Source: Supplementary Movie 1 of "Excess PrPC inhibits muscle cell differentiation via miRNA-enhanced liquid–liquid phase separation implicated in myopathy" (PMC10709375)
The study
The authors examine PrPC in skeletal muscle from myopathy patients and in C2C12 mouse myoblasts, including its interaction with microRNAs, its physical state in cells, autophagy and muscle cell differentiation.

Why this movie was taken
It is part of an "optoDroplet" test of PrPC in living cells. C2C12 cells stably express wild-type mouse PrPC with mCherry and Cry2 inserted after residue 37. Cry2 responds to blue light; the paper uses 488-nm pulses, by default every 2 s, to activate the construct. mCherry (excited at 561 nm) reports where the fusion protein is; brighter means more of it. No microRNA is mentioned for this movie. Single greyscale panel, confocal (Zeiss LSM 880 Airyscan). The printed clock runs from 0 to 1 min 51 s, about 2 s per distinct image; many file frames are repeats. Scale bar 5 µm. A thin box marks a region of interest; the movie caption does not explain it.

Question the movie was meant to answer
How is the tagged PrPC distributed in a living myoblast under blue light, and how do any bright spots behave over time?

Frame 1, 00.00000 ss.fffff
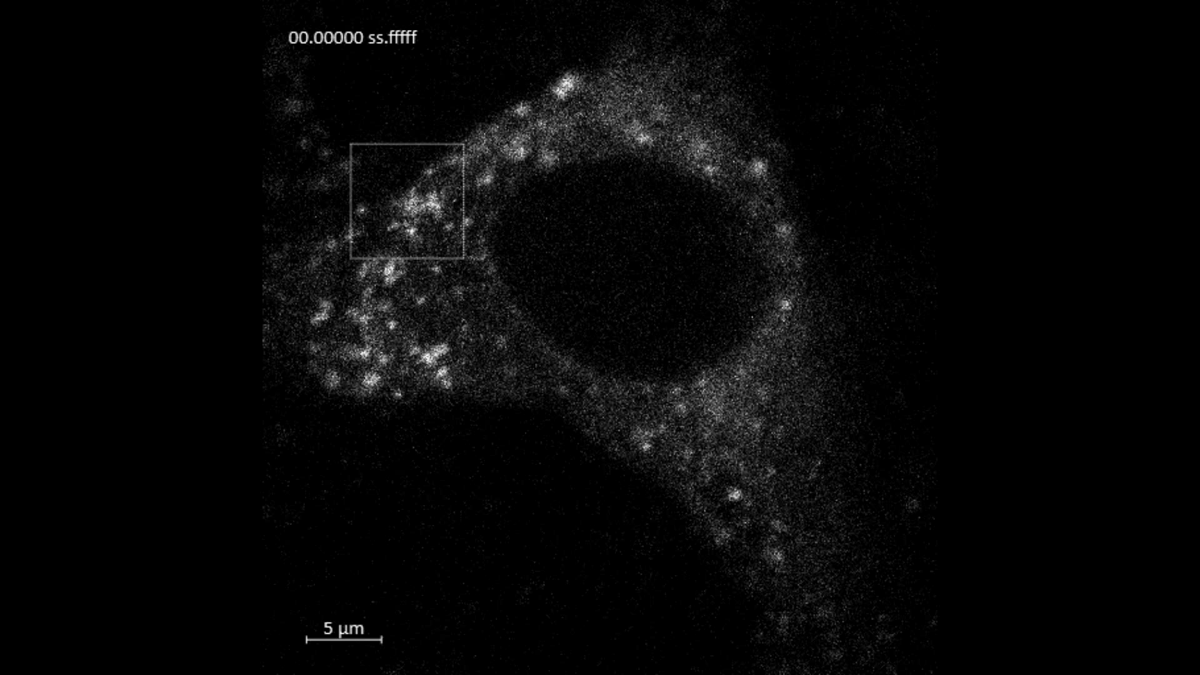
This myoblast makes PrPC carrying mCherry and Cry2 near its N-terminus. PrPC is normally translated into the ER, given a GPI anchor, sent through the Golgi to the plasma membrane and recycled through endosomes, with some ending in lysosomes; a fraction can also remain in the cytosol. Cry2 self-associates under blue light within seconds and falls apart over minutes in the dark. The pulses therefore raise the local valence of PrPC and test whether its flexible N-terminal half then drives it into assemblies, and whether those fuse like liquid or stay fixed.

At clock zero the cell already holds PrPC in two pools: a diffuse haze through the cytoplasm, probably ER or cytosolic protein, and dozens of puncta about 0.5 to 1 µm across. The large oval nucleus excludes both. Puncta crowd the cytoplasm on one side of the nucleus, including the boxed group, and are sparser around the rest of the nuclear rim and in the extension leading away from it. No continuous bright cell border stands out, so most PrPC in this plane looks intracellular. Because the spots exist in the first image, they could be secretory or endolysosomal vesicles, or assemblies formed spontaneously or by earlier light; one frame cannot separate these.

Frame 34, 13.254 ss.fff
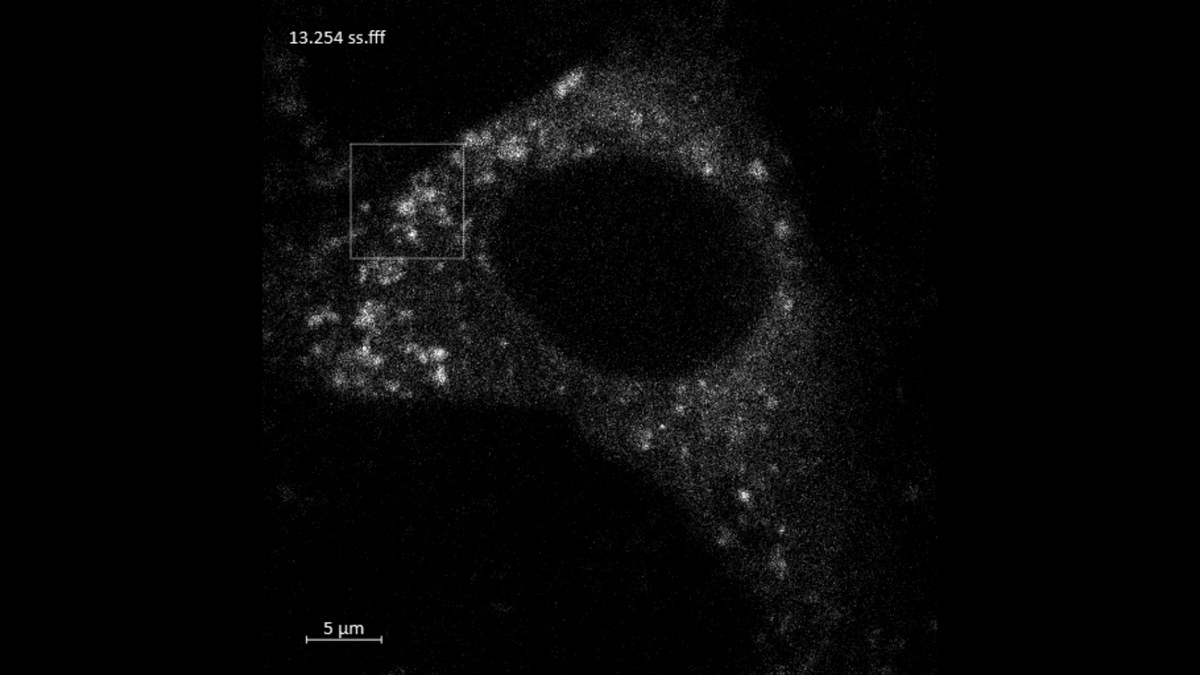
Over these 13 s PrPC is carried about and regrouped within existing assemblies, with no clear burst of new ones condensing out of the diffuse pool. The clearest event is transport: a bright punctum runs along the nuclear rim toward the boxed side, about 3.6 µm at an average near 0.3 µm/s, covering roughly 1 µm in the first interval and looking drawn out on the way. A one-way run of this length is hard to get from diffusion of so large a body, so it is probably a vesicle on a cytoskeletal track. In the boxed group, two neighbouring clusters already touch at clock zero, share an arc until about 9 s, and have come apart to nearly 2 µm between centres by 13 s. That looks more like transient contact than completed fusion, though spots shifting in depth could also give it.

Elsewhere, puncta along the far nuclear rim barely move, while one in the extension shifts by roughly 0.7 µm. A body about 2 µm across, between the box and the nucleus, becomes nearly round by 11 s, as either a fluid droplet or a large endosome could. The bright body at the cell margin stays elongated, so it is not visibly rounding up. The haze persists, so about six default-interval pulses, if given here, have not visibly drained the diffuse PrPC.

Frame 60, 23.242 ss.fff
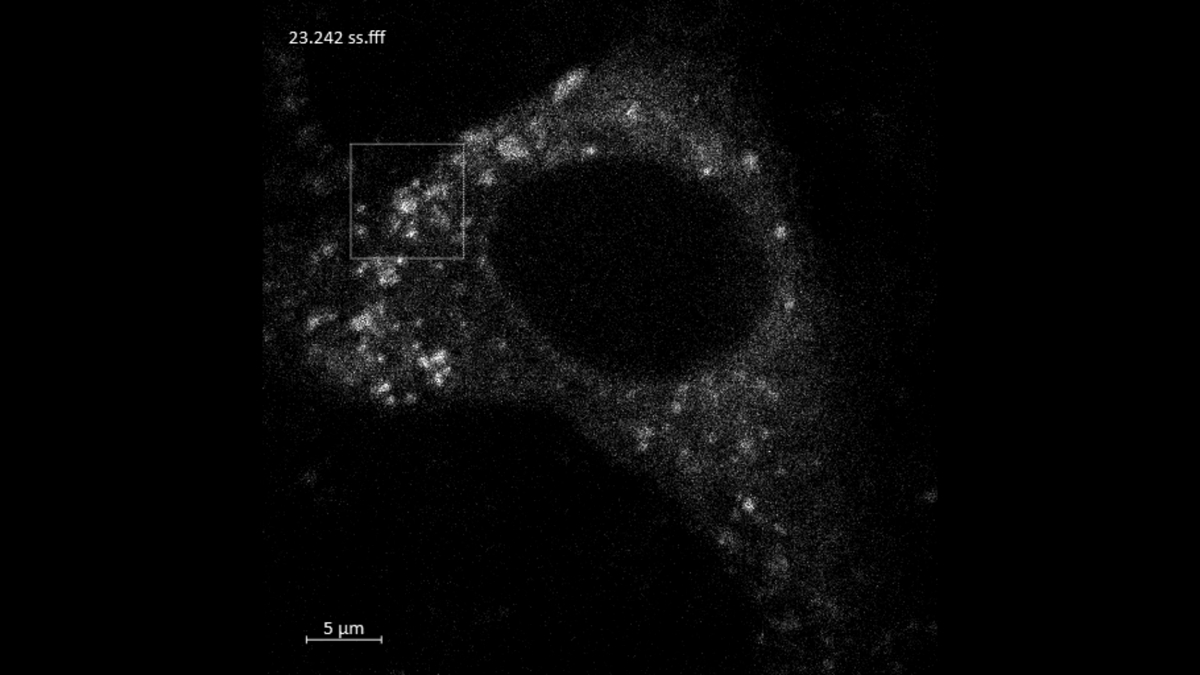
PrPC assemblies now sit beside each other without merging. In the outlying cluster, two bright puncta keep 1.3 to 1.6 µm between their centres from 13 to 23 s, as a lobed group with a third member that also stands out. The two boxed clusters likewise stay roughly 2 µm apart. Neighbours that neither drift apart nor coalesce fit tethered vesicles or adhesive, gel-like assemblies; viscous droplets remain possible, since 10 s may be too short for them to coalesce, and bodies at different depths need not be touching. The large body between the box and the nucleus stays fairly round, about 2.1 by 1.9 µm until 19 s and slightly longer at 23 s, so at least one assembly has the outline expected of a droplet, or of a large endosome.

The punctum that ran along the nuclear rim is now parked, as cargo often pauses between runs. The bright punctum in the extension creeps about 0.8 µm away from the nucleus, and one beside the far nuclear rim shifts similarly, so that rim is less static than I said. The margin body holds its place, which argues against whole-cell drift. Motor runs are often near 1 µm/s elsewhere; this slow creep, under 0.1 µm/s, is probably constrained movement or slow transport. Diffuse PrPC persists, with no evident wave of new assemblies.

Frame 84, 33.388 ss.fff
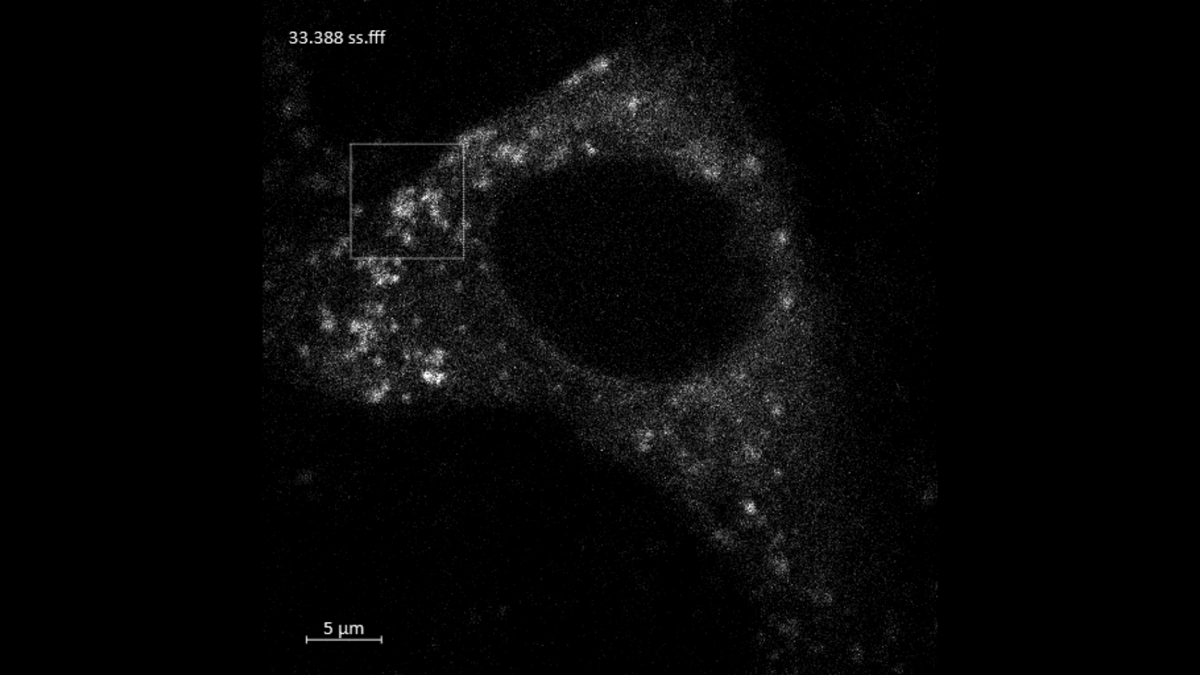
PrPC at the cell margin is now travelling along the cell edge and dividing. Between 23 and 33 s the front advances about 1.8 µm and the rear more than 1 µm, so the body mostly moves rather than only stretching, and from 29 s it resolves into a larger leading and a smaller trailing punctum, about 2 µm apart by 33 s. I earlier used this body as a fixed reference, but it does not stay put. Surface tension resists pulling a droplet in two, so vesicles parting along cortical filaments, or a membrane tubule thinning between two swellings, seem likelier; a condensate stuck to a moving membrane remains possible.

Deeper in the cytoplasm, the boxed spots nearest the nucleus line up into a short chain about 3 µm long by 31 to 33 s, still separate from the brighter boxed cluster beside them. In the outlying cluster, a small elongated body becomes compact by 31 s, which could be relaxation, fusion or simply rotation. The round body between the box and the nucleus lengthens to about 2.3 by 1.5 µm, so its droplet-like outline was not kept. The punctum in the extension has nearly stopped, and the diffuse PrPC still shows no clear depletion.

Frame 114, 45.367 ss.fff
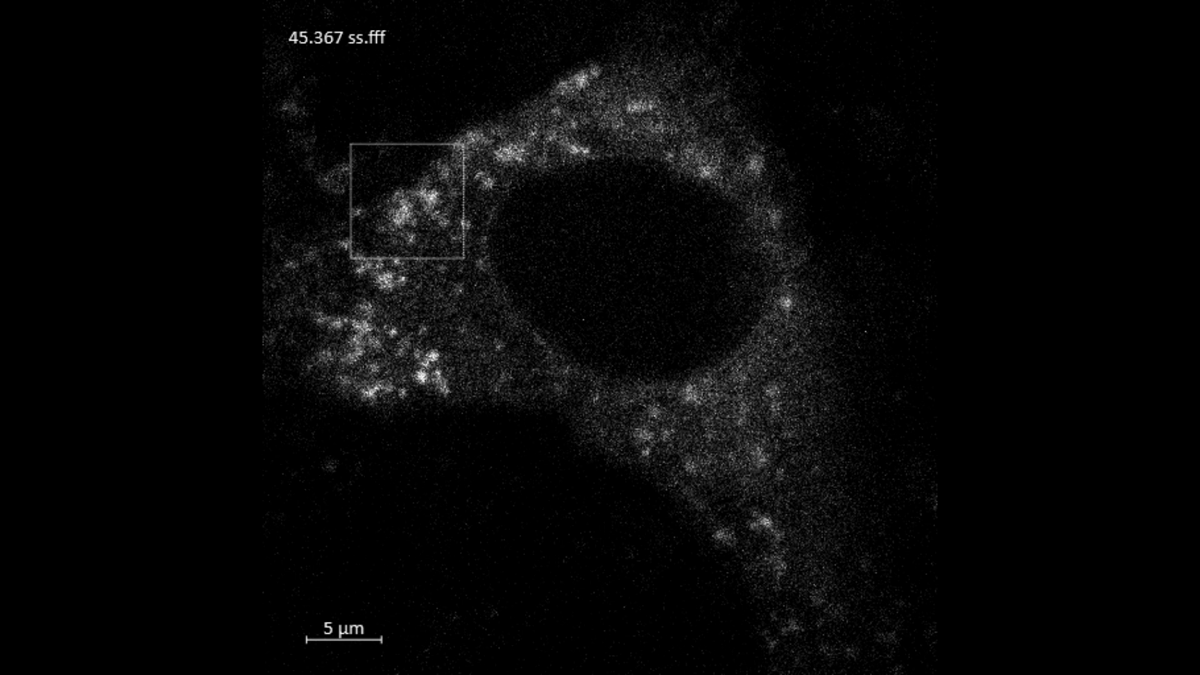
PrPC-bearing bodies now show stop-and-go, reversible motion, which suggests they are pulled by the cell rather than relaxing as free droplets. The bright punctum in the extension stays parked until about 41 s, then moves roughly 1.2 µm farther from the nucleus by 45 s and looks stretched. That burst, about 0.3 µm/s, fits a vesicle or endosome re-engaging a motor, though the frames cannot identify the carrier.

The two margin puncta reach their farthest point at about 35 s; then the leading one turns back, and by 41 s they have rejoined as one compact body of about 2.0 by 1.3 µm. Fusing droplets would do this, but the body is drawn out to about 3 µm again by 45 s, so the compact state does not last; vesicles bunching and spreading, a retracting tubule or a viscoelastic condensate under pull all fit.

In the outlying cluster, separate spots link into a branched chain about 3.5 µm long at 37 to 41 s, then partly loosen. The two boxed clusters touch at their edges at 41 to 43 s but stay distinct, more than 2 µm between centres. A steady punctum at the far nuclear rim dims after 35 s and is lost by about 43 s, through leaving focus or dispersing. Diffuse PrPC remains, without a clear new wave of assemblies.

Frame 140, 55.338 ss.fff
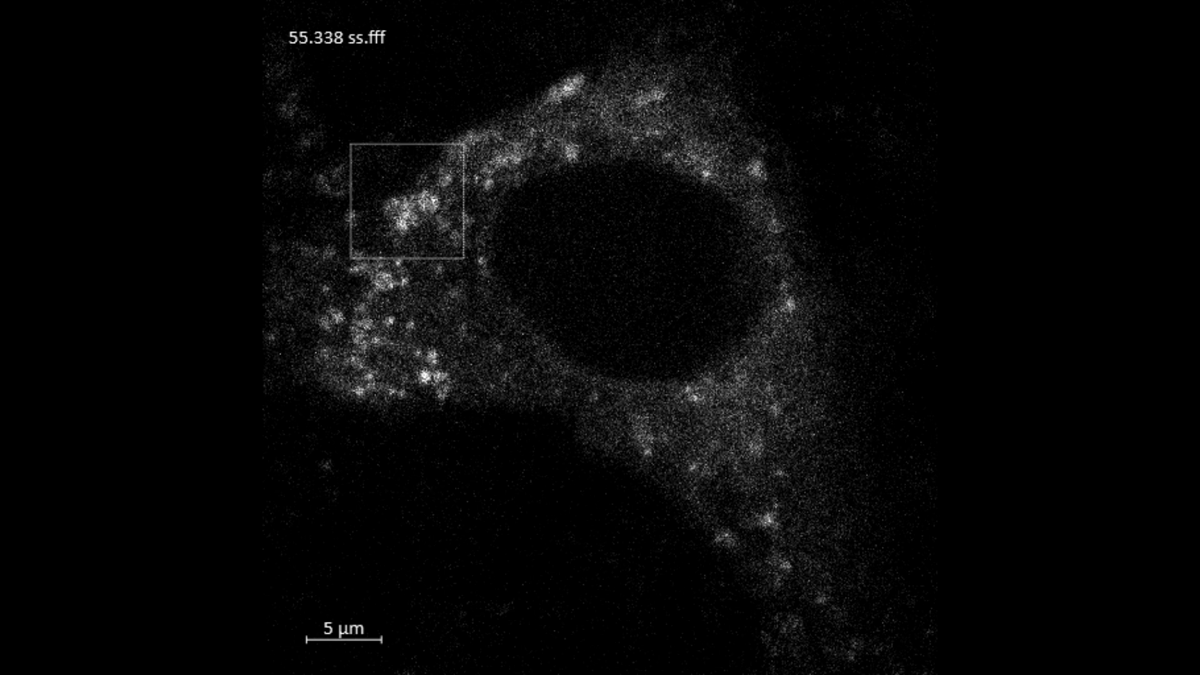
The two boxed PrPC clusters now come together. They part slightly by 49 s, with centres about 2.5 µm apart, close up from 51 s, and by 55 s form one lobed mass nearly 4 µm long. That could be early fusion, but its members remain distinguishable and the same clusters have separated before, so tethered vesicles or sticky, gel-like assemblies still fit at least as well. At 53 s a faint thread reaches from this group toward the nucleus and is gone 2 s later; it may be a membrane tubule, but one image is weak evidence.

The outlying branched chain breaks into separate spots from about 51 s, so that linkage was reversible. The margin streak looks divided again at 47 s, retreats about 1 µm by 49 s as a single body, then holds, still elongated. A second body above the nucleus stretches to about 3 µm at 51 s, then shortens, consistent with intermittent pulling on membranes. The punctum in the extension is nearly parked again. Diffuse PrPC persists.

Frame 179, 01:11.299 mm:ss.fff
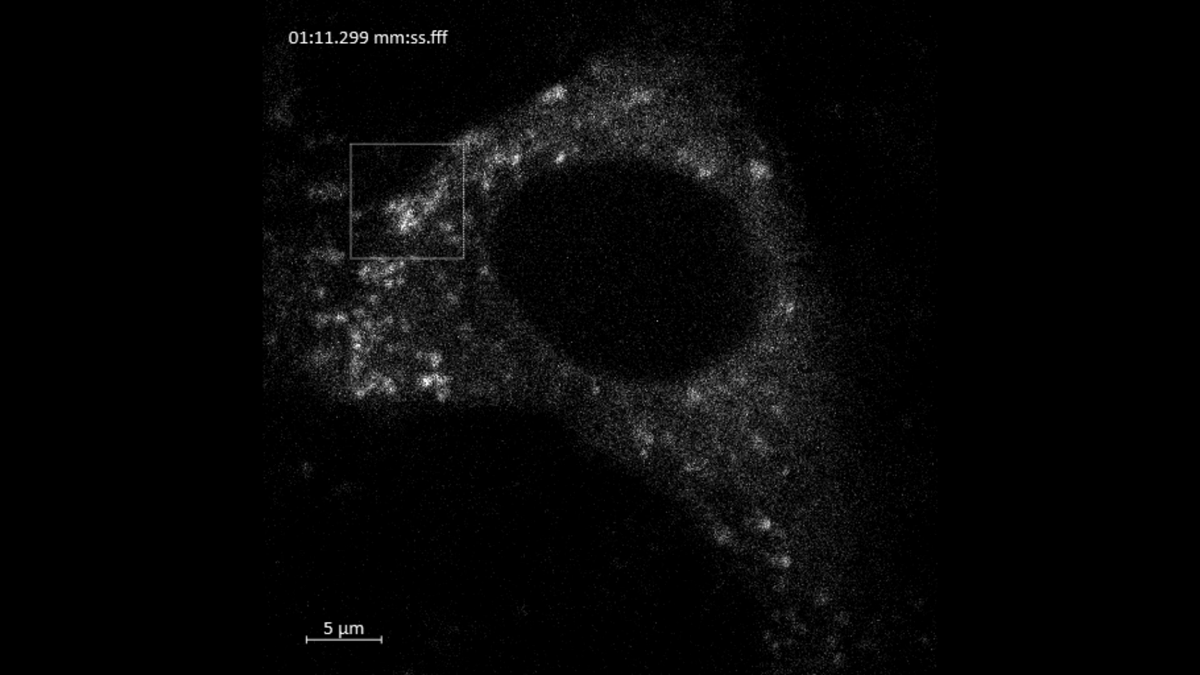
PrPC assemblies in the box now stay joined for the whole 16 s, longer than any earlier contact, yet they spread rather than round up. By 61 s the former pair is a continuous band, and by 71 s it is a granular bright core with a dimmer tail running along the cell edge, about 5 µm overall. The bridge between the two clusters stays brighter than when they were apart, and the group's total signal changes little, so they are probably sharing one body or compartment rather than one sliding out of view. This leaves more room for partial fusion than I allowed. Still, a low-viscosity droplet should contract toward a sphere, so vesicles gathered along a track, a tubular compartment or a slow, viscous or gel-like network seem more likely.

The margin body becomes compact, but partly by losing material: from 61 to 63 s a dim piece separates and moves away along the edge, while the brighter part shrinks to under 2 µm and retreats more than 1 µm the other way. Division and opposed movement fit vesicles or a severed tubule better than a droplet relaxing. Outlying puncta line up into a bent chain again by 71 s, while the bright pair beside them stays lobed. The body between the box and the nucleus, once round, is now a row of separate spots. The extension punctum remains nearly parked, and diffuse PrPC shows no clear depletion.

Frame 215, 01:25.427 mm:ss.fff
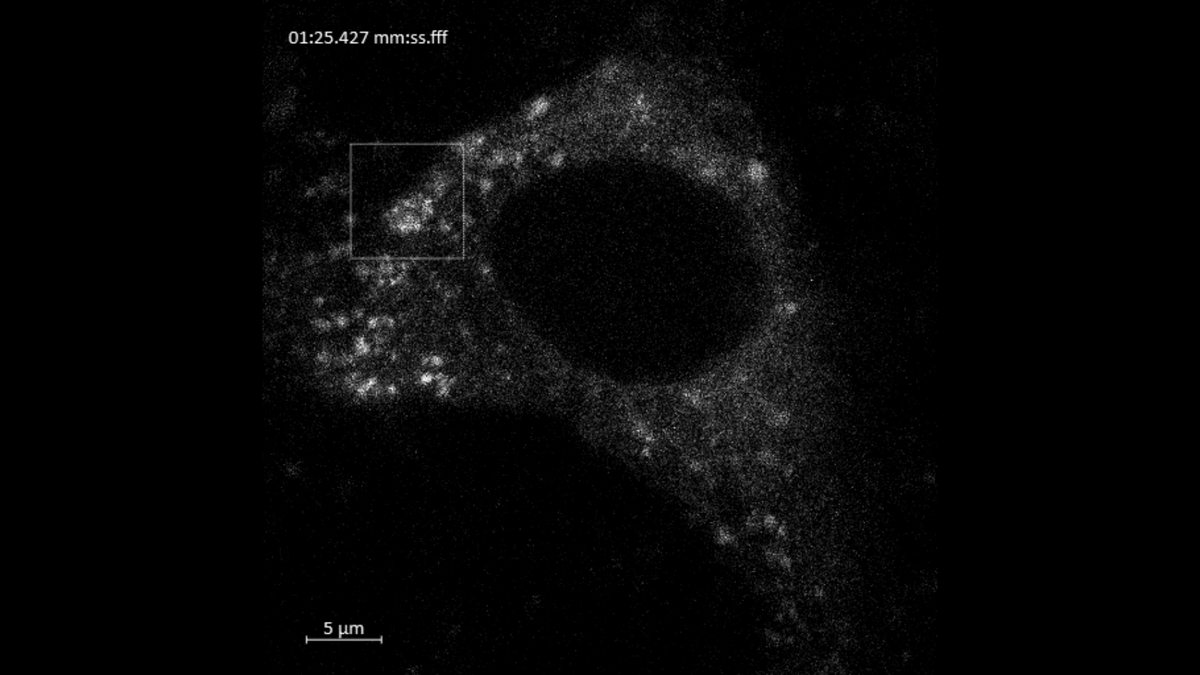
PrPC in the box now gathers into a more compact body. The dim tail along the cell edge loses prominence from about 75 s, and by 85 s the granular core is a more rounded mass roughly 3.4 by 2.3 µm with a much smoother outline. My last note stressed spreading over rounding; this reversal makes slow coalescence of a viscous condensate more plausible. Bright grains still show inside it, and two lobes about 2 µm apart can still be made out, so packed vesicles or a gel-like aggregate that has not mixed remain possible, and part of the tail may have left the focal plane.

Other assemblies behave differently. The outlying chain stays linked until about 79 s, then resolves into separate spots by 85 s, again a reversible contact. The margin body retreats about 1.3 µm along the cell edge toward the boxed group, mostly after 77 s, and shortens to about 1.5 by 1 µm. The dim piece that left it keeps moving the other way until about 83 s, so the two are some 5 µm apart: neighbours on one edge going in opposite directions, which drift or flow of the whole cortex would not produce but independent transport would. In the extension, bright puncta dim and appear as looser groups, through dispersal or movement in depth. Diffuse PrPC persists without evident depletion.

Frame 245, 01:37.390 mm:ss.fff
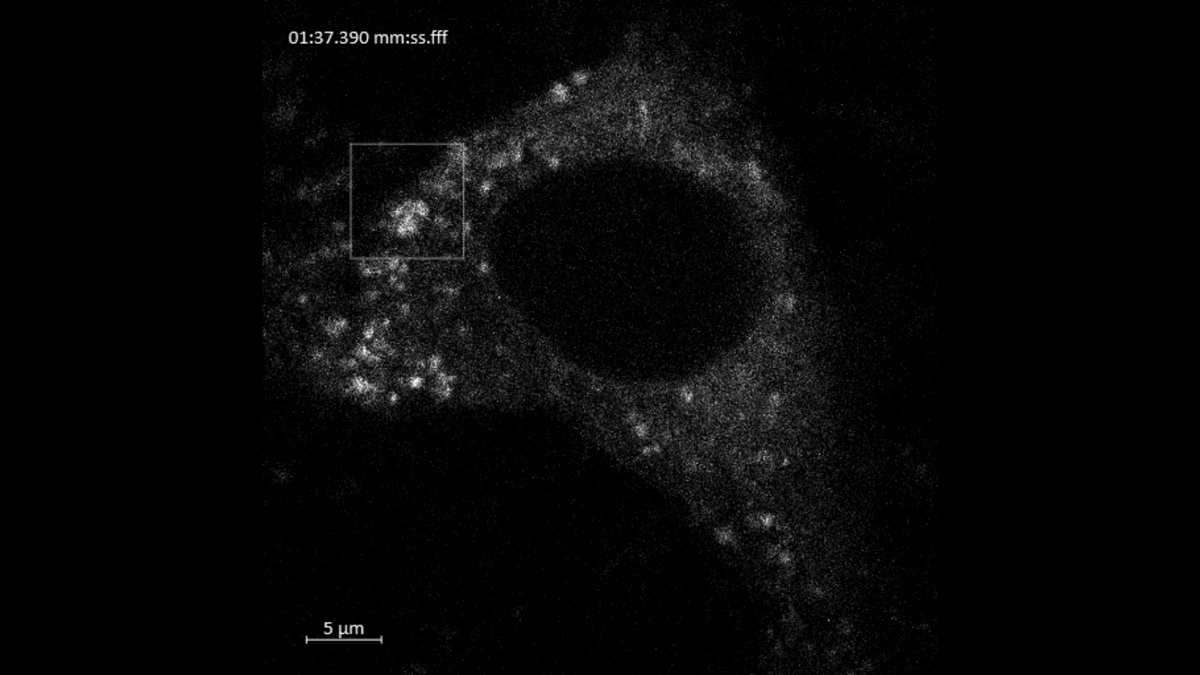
PrPC in the box tightens further, its bright outline shortening from about 3.4 to 2.9 µm at a width near 2 µm, but it does not become a uniform droplet. Around 91 to 95 s its centre is about 15% dimmer than its surround; by 97 s it reads as two lobes whose centres are about 1.4 µm apart, closer than the 2.1 µm of 85 s, with a bright bridge between them. Two bodies coalescing slowly, the dim centre being what is left of the gap, fit this well. Vesicles packed around a core, a large endolysosome with PrPC on its limiting membrane, or an unmixed gel remain possible, but the dip is too shallow and grainy to show a hollow.

The margin body reverses, moving about 1.6 µm back away from the box, mostly by 91 s at up to 0.3 µm/s, while the dim piece that had left it returns about 2.5 µm to meet it. They join as a streak at 93 s and are separate again at 95 s, so touching alone does not make them fuse. Above the nucleus, PrPC forms a thin line about 2 µm long from about 91 s, probably a membrane tubule. In the extension, compact puncta return, weakening permanent dispersal as an explanation. The diffuse pool persists.

